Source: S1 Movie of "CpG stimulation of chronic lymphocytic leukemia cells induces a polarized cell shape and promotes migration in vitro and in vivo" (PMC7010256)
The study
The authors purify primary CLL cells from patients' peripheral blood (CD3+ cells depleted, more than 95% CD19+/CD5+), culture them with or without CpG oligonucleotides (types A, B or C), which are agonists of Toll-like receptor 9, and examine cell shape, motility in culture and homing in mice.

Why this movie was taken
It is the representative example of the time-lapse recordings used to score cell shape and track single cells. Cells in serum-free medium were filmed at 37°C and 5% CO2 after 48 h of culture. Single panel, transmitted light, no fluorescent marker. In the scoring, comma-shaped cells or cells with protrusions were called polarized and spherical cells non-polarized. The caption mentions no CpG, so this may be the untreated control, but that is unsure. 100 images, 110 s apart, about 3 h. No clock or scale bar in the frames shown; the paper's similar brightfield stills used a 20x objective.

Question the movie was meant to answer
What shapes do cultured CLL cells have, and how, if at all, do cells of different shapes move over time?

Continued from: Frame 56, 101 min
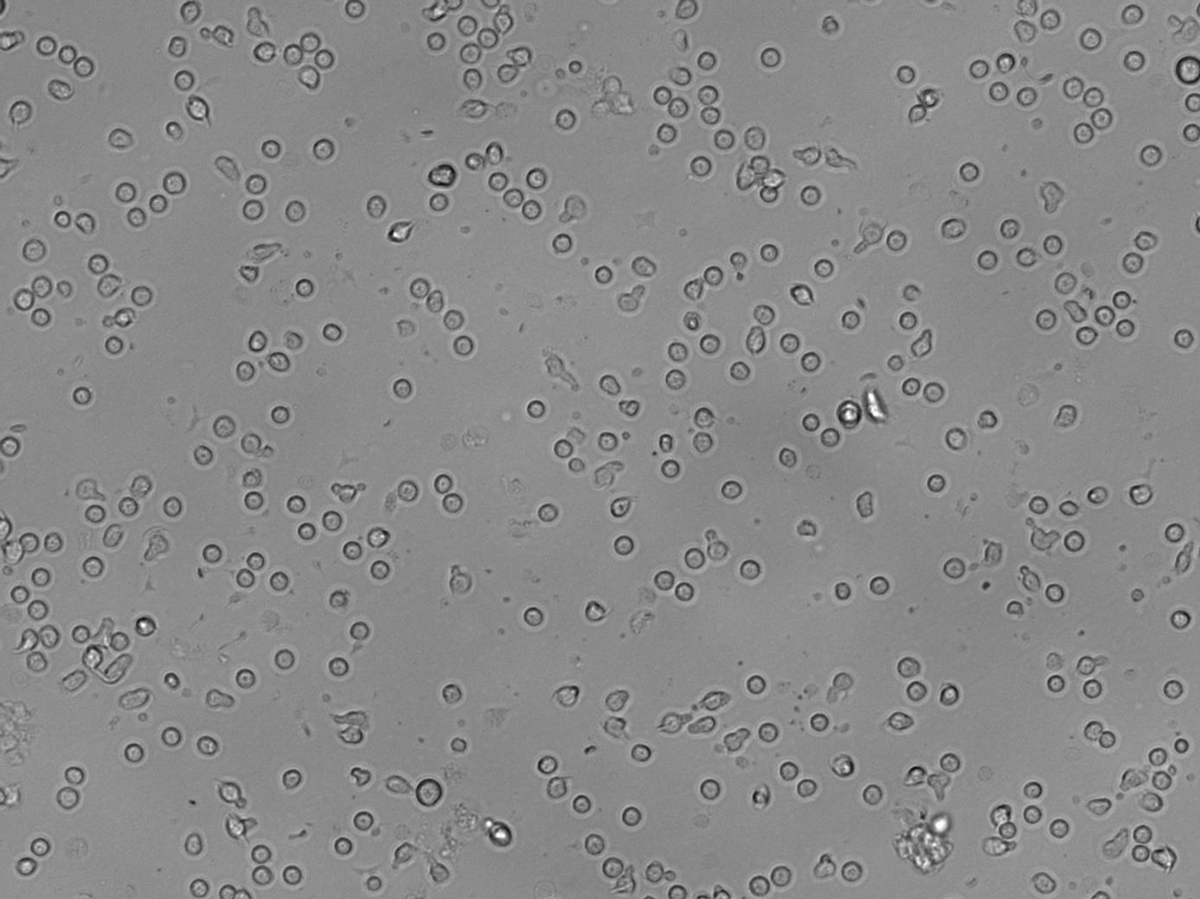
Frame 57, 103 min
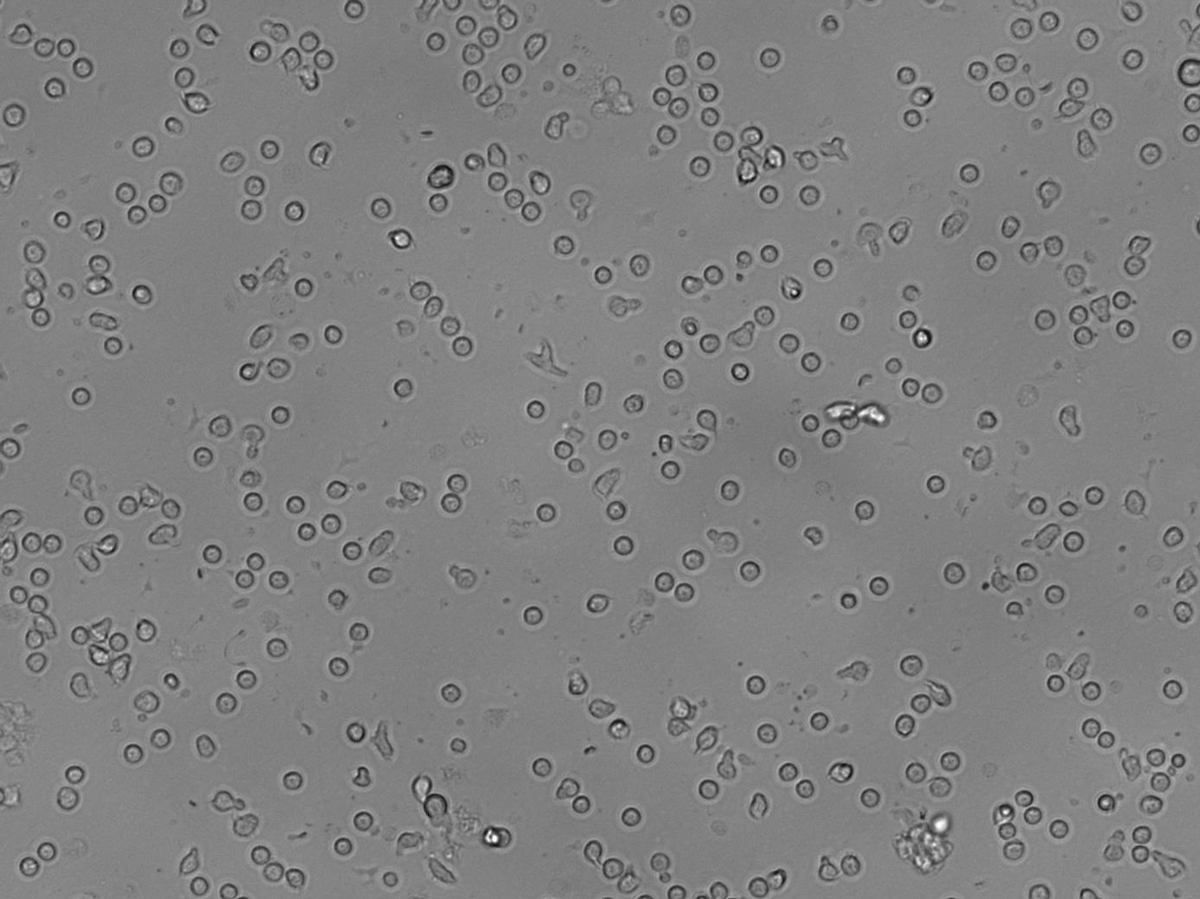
Cells swap between round and polarized states even side by side, so the mix can persist while individuals change. Among the spheres right of the lower group, a pointed cell has rounded nearly in place while a dark sphere has apparently become elongated, with a ragged tail, and touches a neighbour. That neighbour has shifted over half a diameter, perhaps nudged.

The knobbed cell next to the sphere above the touching pair pivoted: its knob stayed put while its body swung around it. The knob is probably an adherent uropod that the front has not yet pulled free. Lower down, two tailed cells advanced about a diameter with narrow ends trailing. Near the centre, an elongated cell has forked, perhaps through competing fronts.

The large cell moved about half a diameter and became slightly oval. A pale, ragged lobe has spread from its leading side, toward the debris, while its small companion lies at its rear side. It is therefore probably pulling itself forward, although a push from behind is not excluded. The touching pair and many isolated spheres stayed put.

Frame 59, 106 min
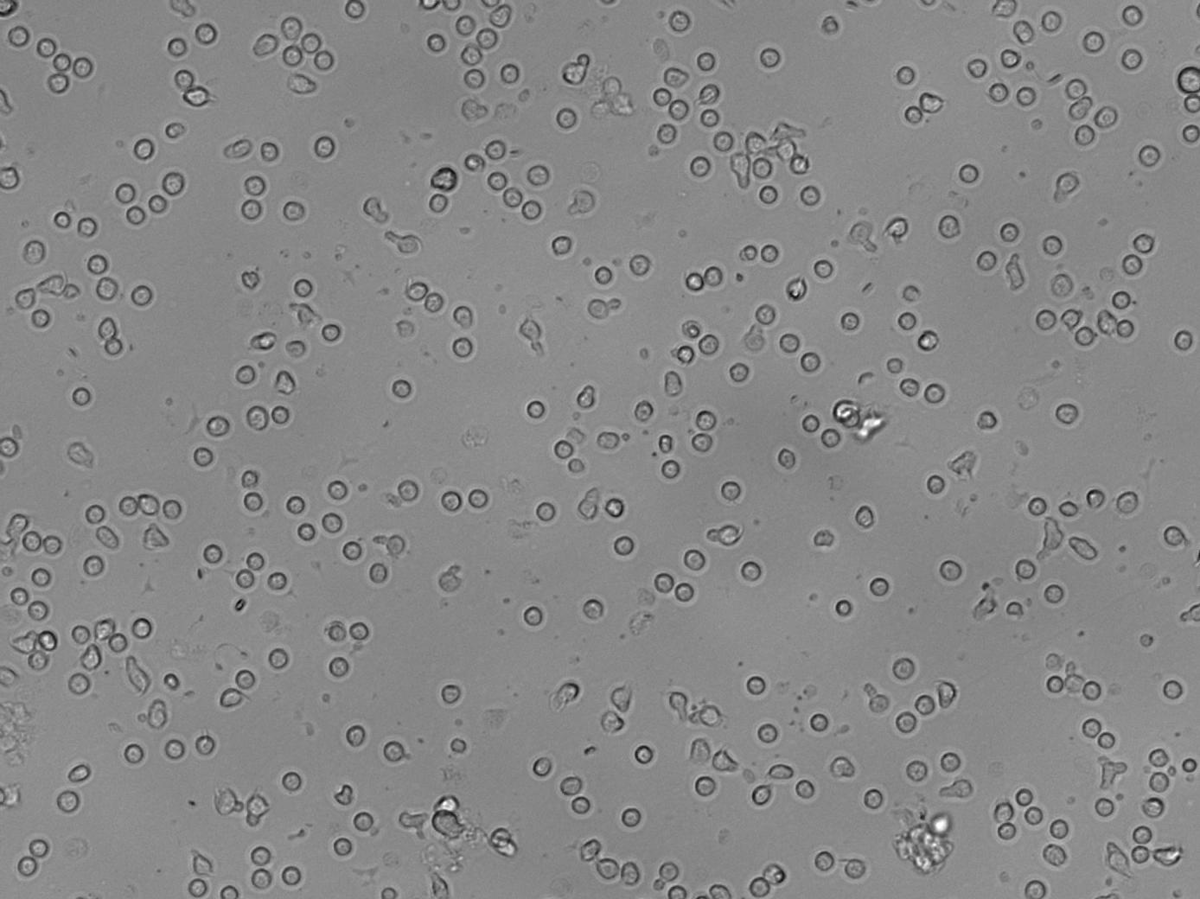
The cells are still passing through brief polarity episodes, and one neighbouring pair at lower left shows both directions within minutes. Its ragged, elongated member became a sphere almost in place by 105 min, while the round one turned pear-shaped, then nearly round again by 106 min. Symmetry breaking can therefore fail within a frame or two, before it yields travel.

The forked cell near the centre settled into one body with a narrow tail and advanced about a diameter, as if one of two competing fronts had won. Nearby, another elongated cell moved more than a diameter with its narrow end trailing.

Left of the centre, a sphere swung from above its touching partner to its side, over one diameter, looking round throughout. It may have crawled on small protrusions or been passively shifted.

The large cell advanced by less than its diameter. Its leading side was broad at 105 min while its companion stayed behind it, so a front of its own is probably pulling it, with pushing still possible. Most isolated spheres stayed put.

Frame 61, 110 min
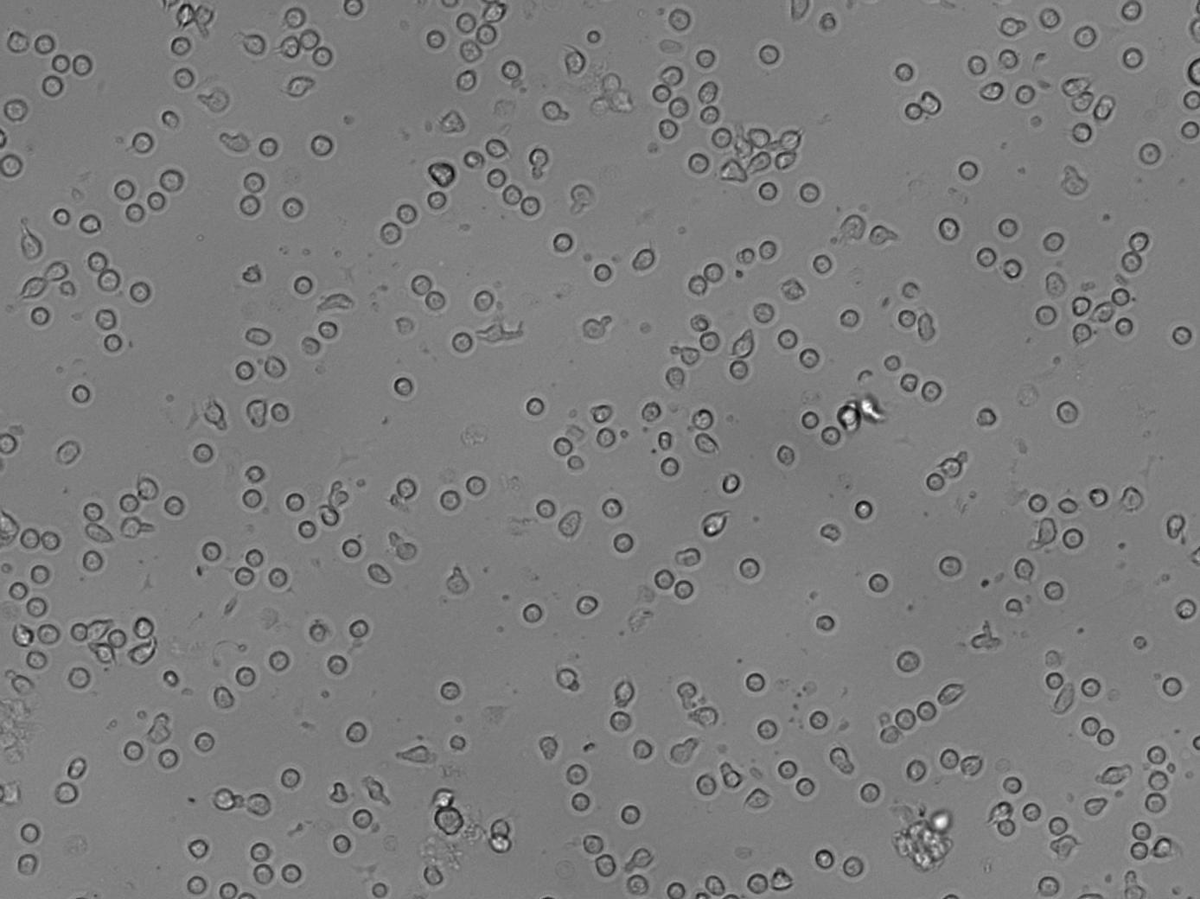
The cells keep collapsing, rebuilding and reversing their polarity, and each switch can finish within one or two frames. Left of the upper centre, two knobbed cells that were neighbours at 106 min are still polarized at 108 min, but by 110 min two smooth spheres touch there. They probably rounded together. Contact may have helped collapse their fronts, but coincidence is equally possible.

The opposite change occurs in the sphere above a resting pair near the centre, which becomes lobed between 108 and 110 min, and in a round cell near the left edge, which grows a tail almost in place.

Beside that lobed cell, a knobbed cell appears to reverse. Its body shifts by less than a diameter toward the former knob, and a new narrow end now points the opposite way. Rear contractility and front actin assembly may have exchanged sides, so a knob need not remain a uropod.

Other polarized cells advanced about a diameter, while most isolated spheres stayed put.

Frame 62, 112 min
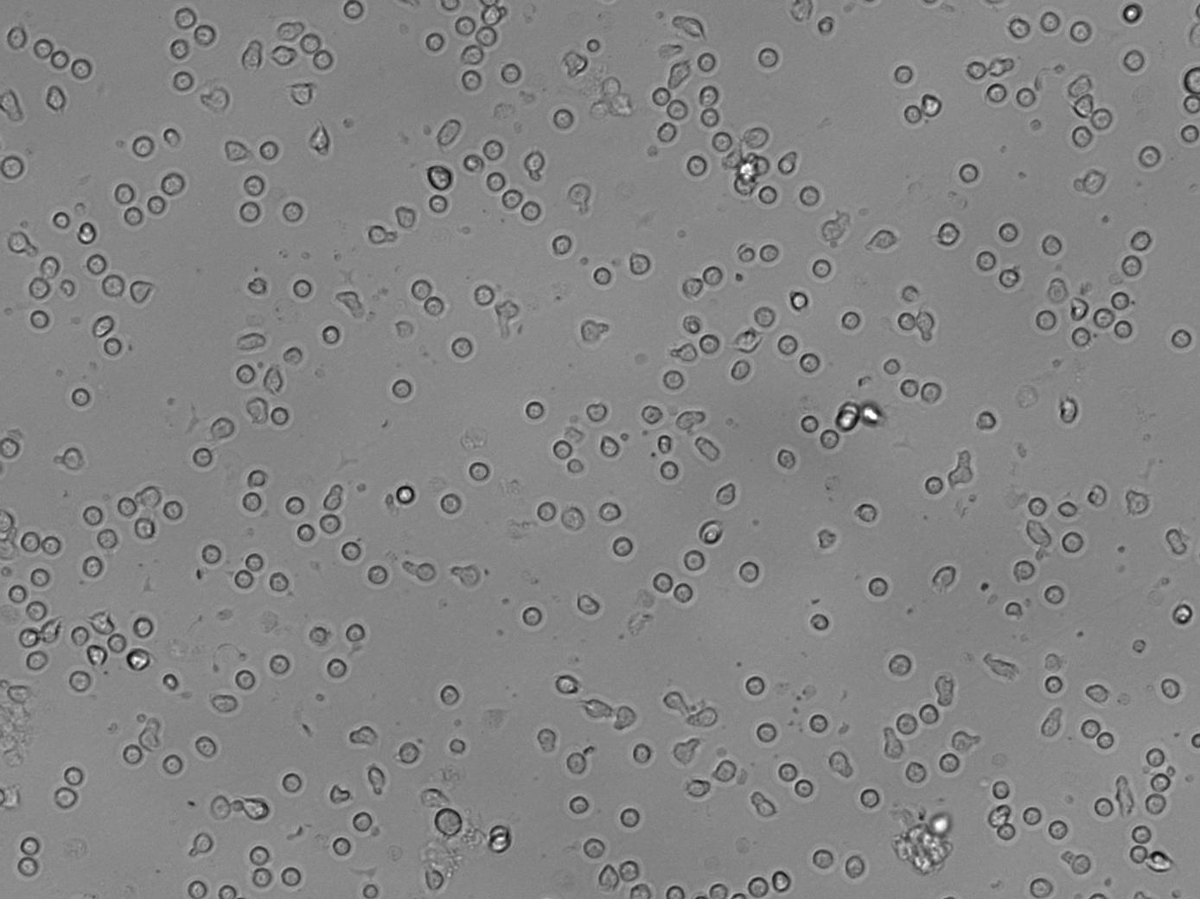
The cells that had just remodelled near the centre have already abandoned their new axes, so breaking symmetry and keeping it are separate steps. The lobed cell above the resting pair is a sphere again, and its neighbour that seemed to reverse polarity has lost its new narrow end and rounded almost in place. That reversal therefore did not become sustained travel; probably the new front collapsed before it gained traction.

To the right, a resting sphere has become a polarized cell with a ragged end, moving only about half a diameter. Farther right, the three-pointed cell has apparently resolved into one elongated body about a diameter away, consistent with one protrusion winning over its competitors.

In the upper cluster, several polarized cells have drawn together into a compact, refractile clump. They probably climbed over one another, since overlap or lifting would change their focus; lasting adhesion cannot be judged yet. Most isolated spheres stayed put.

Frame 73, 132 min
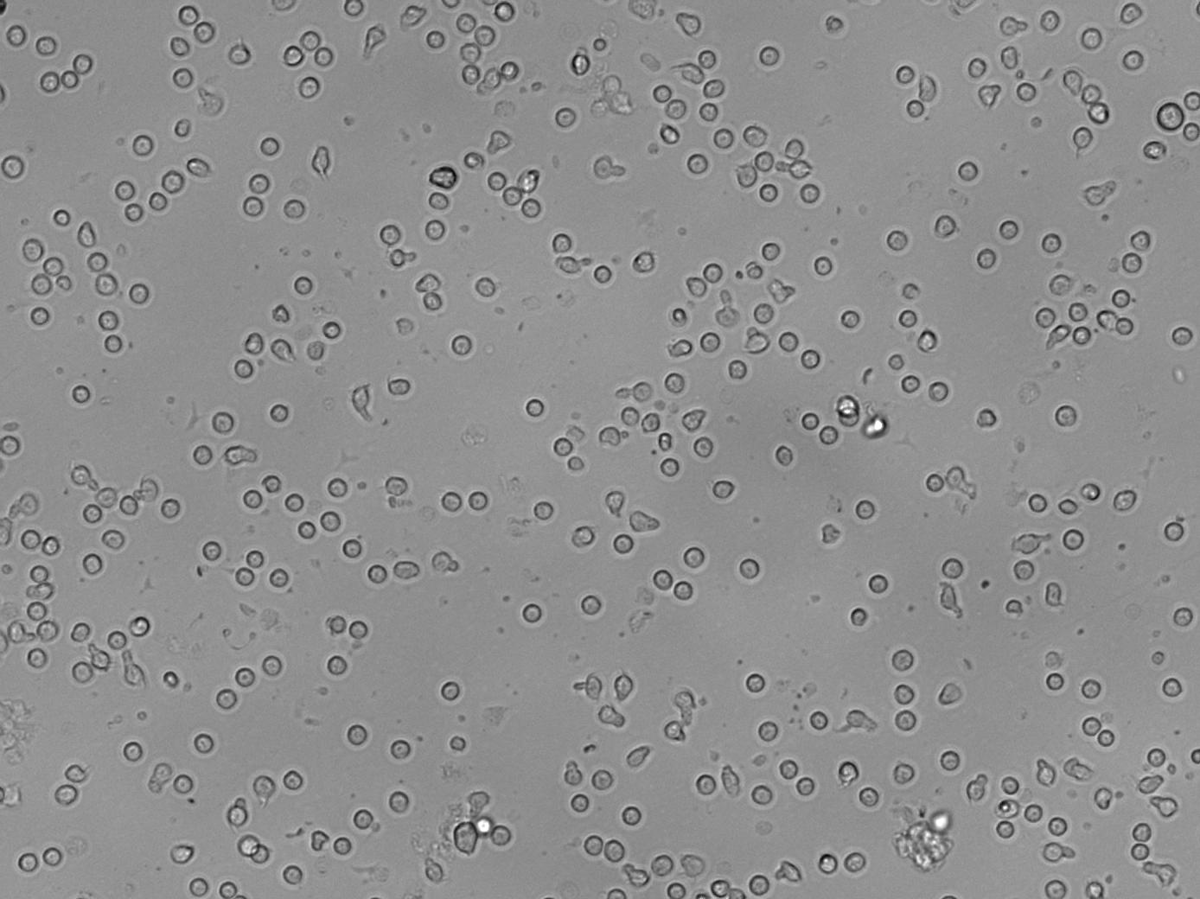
The cells meet and part without binding for long. The compact refractile clump in the upper cluster lost its brightness within a few minutes and is now separate spheres and one elongated cell, so transient overlap or lifting explains it better than stable adhesion. The bright cell left of centre likewise regained an ordinary outline by 116 min, so refractility alone does not mark death.

Polarity and travel remain uncoupled in both directions. The two knobbed cells below and left of centre reshaped throughout these 20 min yet ended within about a diameter, probably lacking traction or a stable axis. Nearby, a cell that looked round drifted steadily over a diameter after 119 min to touch a resting sphere that stayed put; small protrusions or slight local displacement could explain this.

The large cell by the lower debris advanced less than its diameter. Its apparent companion has meanwhile slid across its upper side by about two small-cell diameters, next to a bright, dead-looking cell. The two are therefore on separate paths and the companion is no longer behind the large cell, which weakens pushing and again favours self-propulsion. Many isolated spheres stayed put.

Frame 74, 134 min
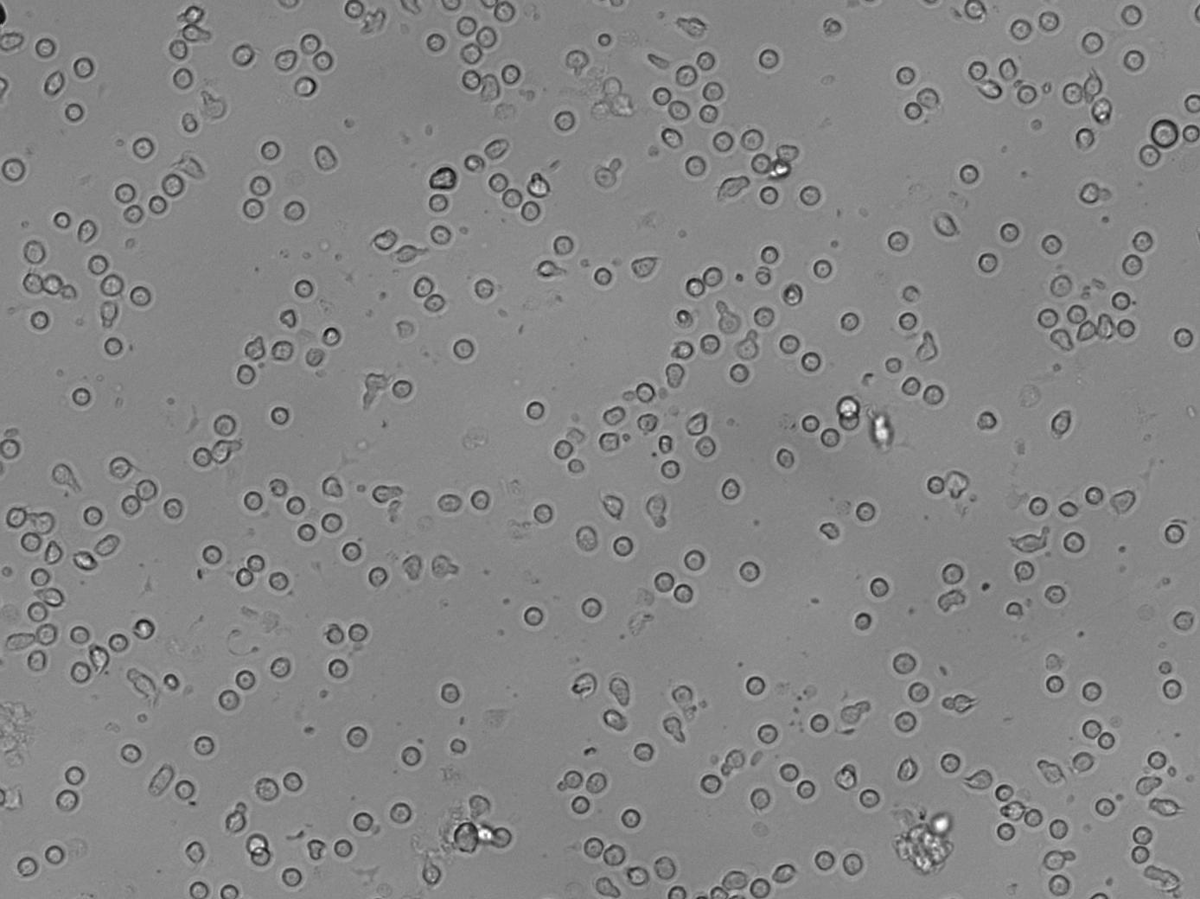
Several cells on the right are breaking symmetry before they travel. An isolated sphere with no touching neighbour becomes spindle-shaped almost in place, and a round, refractile cell below another sphere draws out a narrow end without shifting noticeably. Polarization therefore does not require contact; local cortical weakening or actin assembly could start it. In the small group at far right, two roundish neighbours have also become pointed as the tailed cell beside them broadens, so contact may still influence some cells.

Other cells go the opposite way within the same interval. An irregular, lobed cell right of centre becomes a compact sphere, a tailed cell near the upper right loses its tail, and the cell with a forked tail beside a resting sphere draws it into a broad, lobed body. All three move little, as expected if cortical contraction outpaces protrusion.

The large, dark-rimmed sphere near the upper-right edge shifts by about half its diameter between two stationary neighbours while looking round. Small protrusions or a push are both possible. Most isolated spheres stayed put.

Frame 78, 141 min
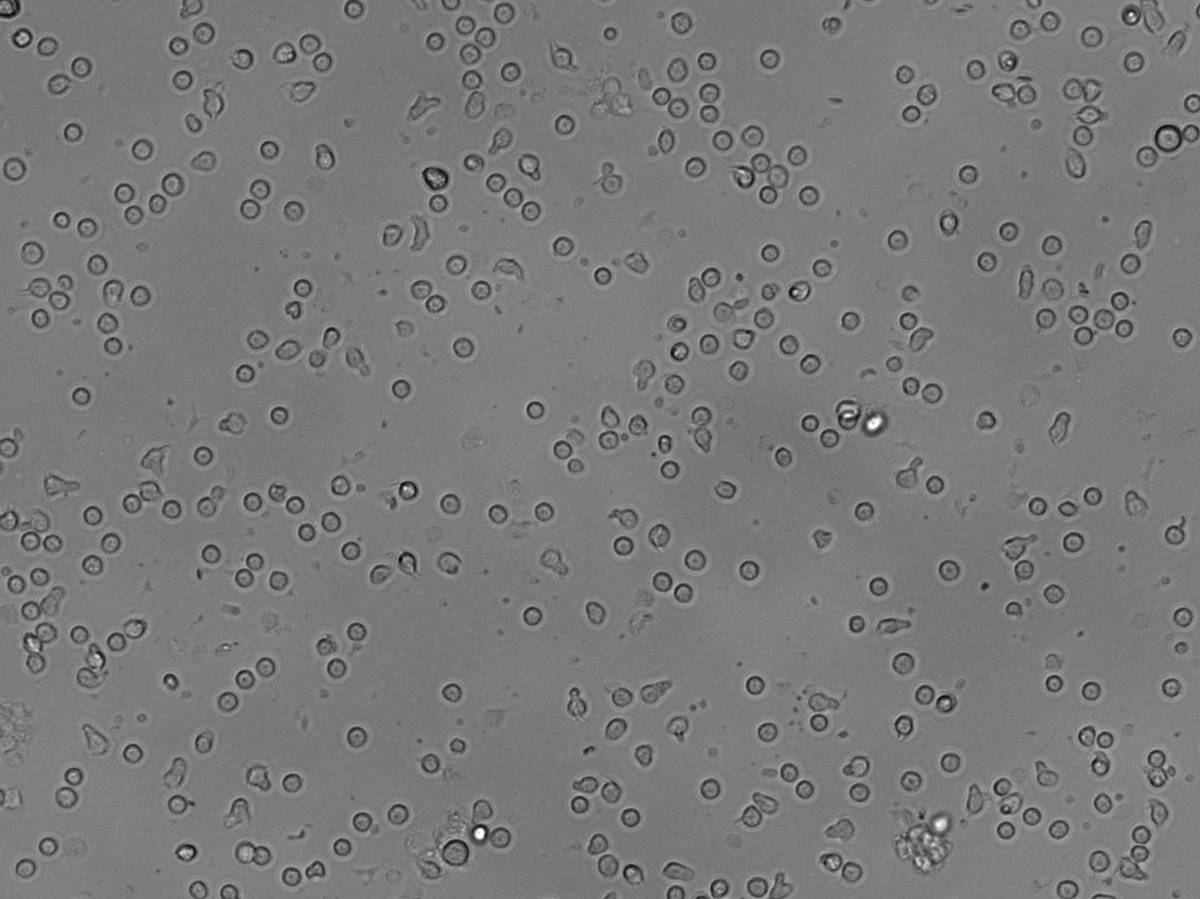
The polarized cells right of centre show that a lobed or redirecting outline can come just before sustained travel. The lobed cell bends and draws out over several minutes, then becomes a spindle and ends about three diameters away beside a small resting sphere, its narrow end trailing. Another crawls over the top of a resting sphere and out the other side, about two diameters, mostly between 136 and 139 min; a knob forms behind its body and follows it, as expected of a uropod pulled forward by myosin.

Near the centre, a knobbed cell reverses: by 139 min its body has moved toward the old knob and its narrow end points back. It then rounds by 141 min, but keeps its gain of about one diameter, so a new front can gain traction before collapsing. Its neighbour rounds, then regrows a knob.

At far right, the two pointed neighbours are spheres again, so any contact effect was brief. Many isolated spheres stayed put.

